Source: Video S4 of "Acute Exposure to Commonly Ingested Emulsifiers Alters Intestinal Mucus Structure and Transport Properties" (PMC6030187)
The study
The authors expose collected pig small-intestinal mucus to the emulsifiers carboxymethylcellulose (CMC) or polysorbate 80 (Tween), or to maleate buffer (MB) as control, and track nanoparticles and bacteria in it.

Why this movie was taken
It is one of six movies (S1-S6) of E. coli mobility. E. coli MG1655 expressing GFP were mixed with MB, 1% CMC or 1% Tween for 5 min, then added to mucus or to MB. The caption does not say which condition this is. Its place in the series suggests bacteria in mucus, mixed with MB or CMC, but this is unsure. Single panel, widefield fluorescence; bacteria are faint bright spots on a dark background. Coloured circles and lines are software overlays (ImageJ Mosaic) marking tracked objects and their paths; they are not fluorescent markers. Methods: 20 s recordings at 30 frames per second; the file has 574 frames, about half of them distinct. No clock or scale bar is visible.

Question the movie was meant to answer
How do individual E. coli move in this test condition, and how far and along what kinds of path do they travel?

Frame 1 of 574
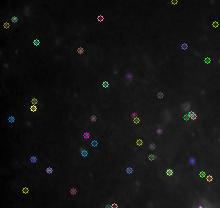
The system is a population of E. coli MG1655, each cell making GFP, probably suspended in pig intestinal mucus, though the caption does not confirm the medium. In liquid, MG1655 swims by rotating a bundle of helical flagella driven by the proton gradient across its membrane. Straight runs at roughly 20 µm/s last about a second, and brief tumbles, when one or more motors reverse, set a new direction. Mucus is a hydrated network of MUC2-type mucin polymers that can slow, deflect or trap a cell body and its flagella. An emulsifier could alter this by changing the network, the viscosity or the bacterium itself. Path shape should help separate these outcomes: long smooth paths mean swimming, small jitter means Brownian motion or confinement, and shared parallel displacement means flow.

At this moment, the cells are scattered mostly singly, with a few close neighbours and no large clumps. About three dozen carry tracking circles, and fainter, blurred glows probably come from cells above or below focus, as expected if bacteria occupy a three-dimensional medium. GFP shows where cells are, but not whether their motors are turning. No paths have yet accumulated, so swimming, trapping and drift remain undistinguished.

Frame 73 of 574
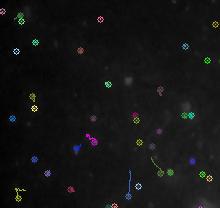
Over roughly 2.5 s, the E. coli behave as a mixed population: most stay where they were, while a few travel. Near the lower edge one cell moves along an almost straight path for about four spot widths, and another follows a smooth curve, then slows and nearly stops beside a stationary cell. Such persistence suggests flagellar propulsion, though local currents are not excluded. A third cell, at lower left, makes a jagged path with a near right-angle turn, which could be a tumble or deflection by an obstacle. In the upper-left corner two moving cells converge and end side by side.

Travellers head in different directions past unmoving neighbours, arguing against uniform flow. The longest path spans only a few cell-spot widths, so these cells are probably much slower than free-swimming MG1655, although no scale bar confirms this. The stationary cells may be held by mucin, attached to glass, or non-motile. Some tracks restart under new identities on the same cell, so drawn paths can underestimate travel.

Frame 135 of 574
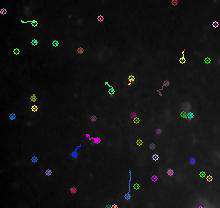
The mobile E. coli now show stop-and-go movement, while most of the population still holds position. The straight runner near the lower edge has not advanced over these 2 s. The two cells that met at upper left part again: one leaves over the top edge within about 1 s, while the other runs sideways for under a second, then slows almost to a halt. Meeting therefore did not bind them together. The curved-path cell had paused beside its stationary neighbour, but now backs away at a sharp angle and keeps retreating under a new track, so its contact was temporary. The jagged mover at lower left leaves the field.

Near the centre, one cell zigzags outward and then stalls, a second creeps steadily away, and a third shuttles back and forth with little net gain. Their unrelated headings further weaken bulk flow as the cause.

In other porous gels, E. coli hop between traps and reorient to escape [PMC6502825]; something similar probably happens here. Brief surface attachment or intermittent flagellar activity could also produce these pauses, and no mesh is visible to decide between them.

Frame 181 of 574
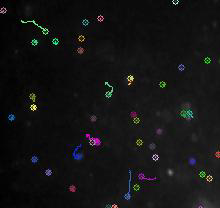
The motile E. coli keep restarting after pauses, so at least some of the stops are reversible holds. At upper left, the cell that had nearly halted turns about 40° and advances steadily toward two stationary cells. Near the lower edge, the cell that curved in and then backed away from its stationary neighbour creeps at first, then gathers speed sideways across the field, heading for the old path of the halted straight runner, which has still not moved. A cell left of centre doubles into a sharp hook, and the slow creeper near the centre bends back and almost stalls.

Their differing headings and timing fit self-propulsion better than shared flow. Flagellar reorientation probably frees a cell from a pocket or weak attachment, although a restarted motor bundle could look the same. Bends like these keep net displacement well below path length.

Two newly tracked cells near the top were already present as faint glows, and one had been swimming past the other, so some motile cells go unmarked. Elsewhere some tracks end or restart where a glow remains, so a lost track does not mean the cell swam away.

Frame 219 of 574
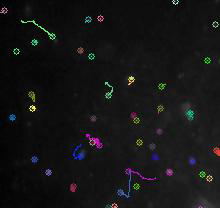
A long hold does not permanently stop an E. coli cell: the straight runner near the lower edge, parked for roughly 4 s, slips free late in this 1.3 s interval. It leaves at more than a right angle to its old run, as expected if a flagellar tumble or reversal backed it out of a pocket, although release of a weak attachment is also possible.

The sideways mover keeps a steady pace and reaches the place where that runner began, passing well clear of where it was parked. The upper-left traveller continues along its line more slowly, and the creeper near the centre stays stalled.

One of the fastest cells leaves almost no drawn path: it slides past a stationary neighbour left of the top centre while its track is repeatedly renamed. Drawn paths therefore under-report the motile fraction as well as distance. A stationary cell ahead of the upper-left traveller dims, probably leaving focus.

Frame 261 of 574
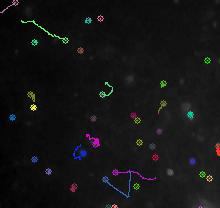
The freed E. coli are sustaining directed runs, which suggests that their flagella still drive them once they leave a hold. The long-parked runner near the lower edge keeps a straight line and steady pace throughout these 1.4 s, covering about three spot widths, while the sideways mover travels equally evenly past the place where that runner first started.

At upper left, the traveller instead nearly halts for about 0.4 s, then resumes on a shallower heading. A cell in the corner above it holds, then accelerates obliquely toward the edge. These two move opposite to the lower pair, with unmoving cells between them, again arguing against shared drift.

The creeper near the centre restarts briefly and stalls again, its path now a U with little net gain. Nearby, the shuttling cell stays confined; local trapping or tethering could explain this.

Several stationary cells lose their circles while a faint glow remains, so fewer tracks do not mean fewer bacteria.

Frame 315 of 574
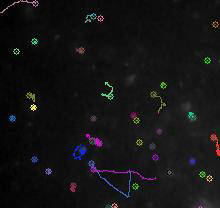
The motile E. coli now give their clearest sign of independent propulsion: two cells near the lower edge cross at close range without sharing a course. The sideways mover keeps its heading and even pace for the whole 1.8 s. The long-parked runner slows, curves away from its straight line, then speeds up and passes just ahead of it. A local current should carry such close neighbours together. The runner's gradual bend looks less like a tumble than steering by a surface or soft obstacle, although neither is visible.

Other cells switch state. The U-path cell near the centre stalls, then reverses over its own track, probably backing out of a hold. A slow cell right of centre advances and turns sharply. A cell near the top creeps toward its stationary neighbour. The upper-left traveller reaches a stationary cell, where its track ends; the tracker probably merged them, so contact is unproven. The shuttling cells stay confined.

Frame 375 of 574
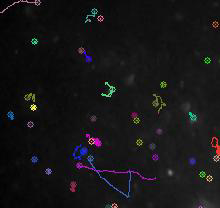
The motile E. coli turn from directed runs back to holding and reversing, so swimming here is a repeated exchange between runs and pauses. After crossing, the long-parked runner slows and stops within about 1 s. The sideways mover carries on past it for roughly two spot widths, then slows and nearly halts in the last half second. Their separate stopping times fit individual snagging or reorientation better than a slackening current.

Elsewhere cells double back. The cell near the right edge closes a loop toward its start, the slow cell right of centre heads back alongside its old path, and the U-path cell pauses partway along its own track. Such retracing suggests the cells back out of dead ends, though weak tethering could also pull them back. The cell near the top waits about 1 s, then turns nearly 90° to pass its stationary neighbour.

The upper-left traveller was probably not captured by the stationary cell left of the top centre. For about 1 s the two share one spot, brighter than that cell was before, and then a newly tracked cell moves off the far side on roughly the same heading while the spot dims again. The traveller most likely paused there and went on, although an exchange of the two cells would look the same.

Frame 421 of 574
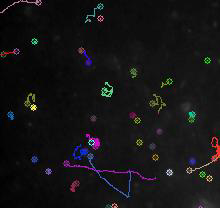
At least some pauses end without the E. coli changing direction: the sideways mover stays almost stalled for about 0.7 s, then speeds up along its old heading. A tumble or reversal would probably have redirected it, so its flagella more likely kept pushing until a soft obstacle or weak attachment gave way. The long-parked runner beside it barely shifts.

The most persistent run now comes from a cell at the right edge. It leaves the neighbourhood of the looping cell and curves gently for about four spot widths over 1.5 s, passing stationary cells without dragging them.

The U-path cell cuts slowly across its opening instead of continuing back along its track, which weakens my dead-end reading for this cell; it circulates locally. A confined cell right of centre creeps out midway, while the cell at the top turns sideways and stalls.

The sudden track at the left edge may link two separate cells, so it is weak evidence for a fast swimmer.

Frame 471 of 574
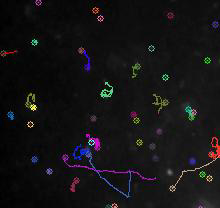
The most persistent E. coli runner now pauses and reorients. The cell from the right edge slows, holds for roughly 0.3–0.5 s, then turns about 60° and runs straight past the stationary cell that had lain ahead. It turned about two spot widths short, so that neighbour was not what stopped it. A flagellar tumble probably redirected it, though unseen mucin could also have blocked and deflected it.

The sideways mover turns roughly 90° within the first half second and then only creeps along its new heading, while the long-parked runner barely shifts. The slow cell right of centre waits nearly 1 s, then crosses its old track to the opposite side, and a shuttling cell nearby edges out of its confined patch. These cells remain active, but turning back keeps their net travel small.

At the left edge, two spots flicker in and out of detection without moving, strengthening my suspicion of a false link; a sudden track near the upper right, followed by no travel, is probably another.

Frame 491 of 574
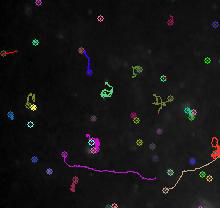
The most active E. coli now make short, individual steps, as expected if they keep swimming but repeatedly meet resistance or reorient. Over about 0.7 s, the runner from the right edge bends some 40° onto a shallower heading, creeps, quickens and then nearly halts, gaining only about one spot width. A weak tumble or deflection by unseen mucin could explain the turn.

A cell near the upper right, at rest at the start, slips about one spot width and slows in a small hook. The slow cell right of centre moves away from its old track before easing off, and the traveller left of the top centre creeps onward. Their differing headings again disfavour flow, while the sideways mover barely advances.

The long-parked runner loses its path beside a shuttling cell, whose track later vanishes too; a glow and a new track remain there. The tracker probably confused these close neighbours, so neither departure nor attachment is shown.

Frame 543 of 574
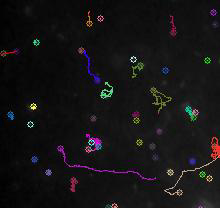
The motile E. coli again pair pauses with large turns, which keeps net travel small. The runner from the right edge holds for about 0.3 s, then makes a hairpin turn and gains roughly two spot widths almost back the way it came. In crowded swarms, jammed E. coli escape by backing up with a head-to-tail reversal [PMC7326100]; that could happen here, though a cell recoiling from soft mucin or making a large tumble would look similar.

The slow cell right of centre doubles back at a steady creep and ends near an old corner of its path, so about three spot widths of travel return it to familiar ground. The traveller left of the top centre also pauses, then resumes about 45° off its old heading.

Other cells show that hold times differ: a newly tracked cell near the top runs straight past its stationary neighbour, and the upper-right cell creeps, then quickens in the last 0.3 s.

Beside the long-parked runner's last position, two mobile spots resolve again, supporting tracker confusion, but their identities stay uncertain.

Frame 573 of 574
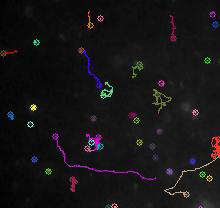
The sideways E. coli is swimming persistently again, holding its new heading since its sharp turn and gaining about two spot widths at a nearly even pace over this 1 s. Its track spans nearly half the field with little doubling back, so a reorientation, probably a tumble or deflection, need not cancel travel.

Other motile cells gain less. The right-edge runner continues steadily after its hairpin for about one spot width, then stalls at the end. The traveller left of the top centre advances about one spot width. The slow cell right of centre holds for about 0.6 s, then edges back along its old path. The upper-right cell creeps on. Near the right side, a track vanishes while its blurred glow remains, so that cell has not clearly left.

The film thus ends with a mostly stationary population and a few slow, intermittent swimmers. Local trapping in mucin is plausible, but these paths alone reveal neither the medium nor any emulsifier effect.

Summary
E. coli swims by turning flagella driven by the proton gradient, and tumbles or reversals redirect it. In porous gels, runs are cut short by holds from which cells escape by reorienting [PMC6502825]. Over about 19 s, most cells here stayed in place while a minority moved slowly and intermittently. Many stationary cells shifted by only a small part of a spot width, so the field did not drift.

One runner near the lower edge went straight by about 2.5 s, parked for roughly 4 s, and slipped free at a sharp angle by 7.3 s. Near 10 s it crossed the sideways mover on a different course, which argues against shared flow and for self-propulsion. The sideways mover was the cell that had first curved toward a stationary neighbour and backed away by about 4 s. It stalled near 12.5 s, resumed its heading, turned near 14 s and was still advancing at 19.1 s.

A cell from the right edge ran, turned about 60° by 15.7 s and nearly reversed by 18.1 s. The upper-left traveller reached a stationary cell at 10.5 s and probably continued beyond it about 1 s later. Other cells looped or shuttled locally. Trapping in mucin is plausible, but no mesh was visible, so surface attachment or uneven motor activity remain possible.

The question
The movie answers this partly. It shows three behaviours: cells holding position throughout (compare frames 1 and 573), cells making looping or folded paths with little net gain (frames 315–573), and a few making longer runs broken by pauses and turns. The sideways mover gained about 15 spot widths, half the field's width, in about 15 s (frames 128–573). The upper-left traveller went about as far over the whole film if it is the same cell on both sides of its stop (frames 1, 315, 375, 573). The cell right of centre drew a long path but ended only a few spot widths from its start (frames 315, 471, 573).

In a sister recording (Video S1, condition unstated) most tracked cells swim long smooth arcs at 20–30 pixels per second. Here the fastest 1% of tracked half-seconds reach only about 15, and most are near zero. If scale and frame rate match, motility here is strongly restrained.

Without a scale bar, distances and speeds stay relative. Broken or swapped tracks bias path lengths, and motion in depth is lost. The unknown condition prevents any conclusion about an emulsifier.

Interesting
1. Cells leave holds in different ways: the sideways mover kept its heading (frame 421), while the parked runner left at more than a right angle (frame 219). This could mean both yielding obstacles and flagellar reorientation end holds. I am fairly sure of the paths, unsure of the mechanism. Labelled flagella, and smooth-swimming cheY mutants, would test it.

2. Some cells made closed local loops, including the U-path cell (frame 421) and one at the right edge (frame 375). They could be caged by mucin, tethered, or circling near glass. Confidence is moderate, since tracker swaps affect some loops. Three-dimensional tracking, checking for consistent turning direction, and a buffer-only control would separate these.

3. Stationary and motile cells sat side by side throughout, and moving cells met stationary ones and parted again (frames 73–135, probably 315–375). Stationary cells could be trapped, attached, or lacking motor activity. I am confident of the mixture, not its cause. Non-motile motA mutants, a membrane-potential dye, and mucin digestion to see whether cells resume swimming would help.

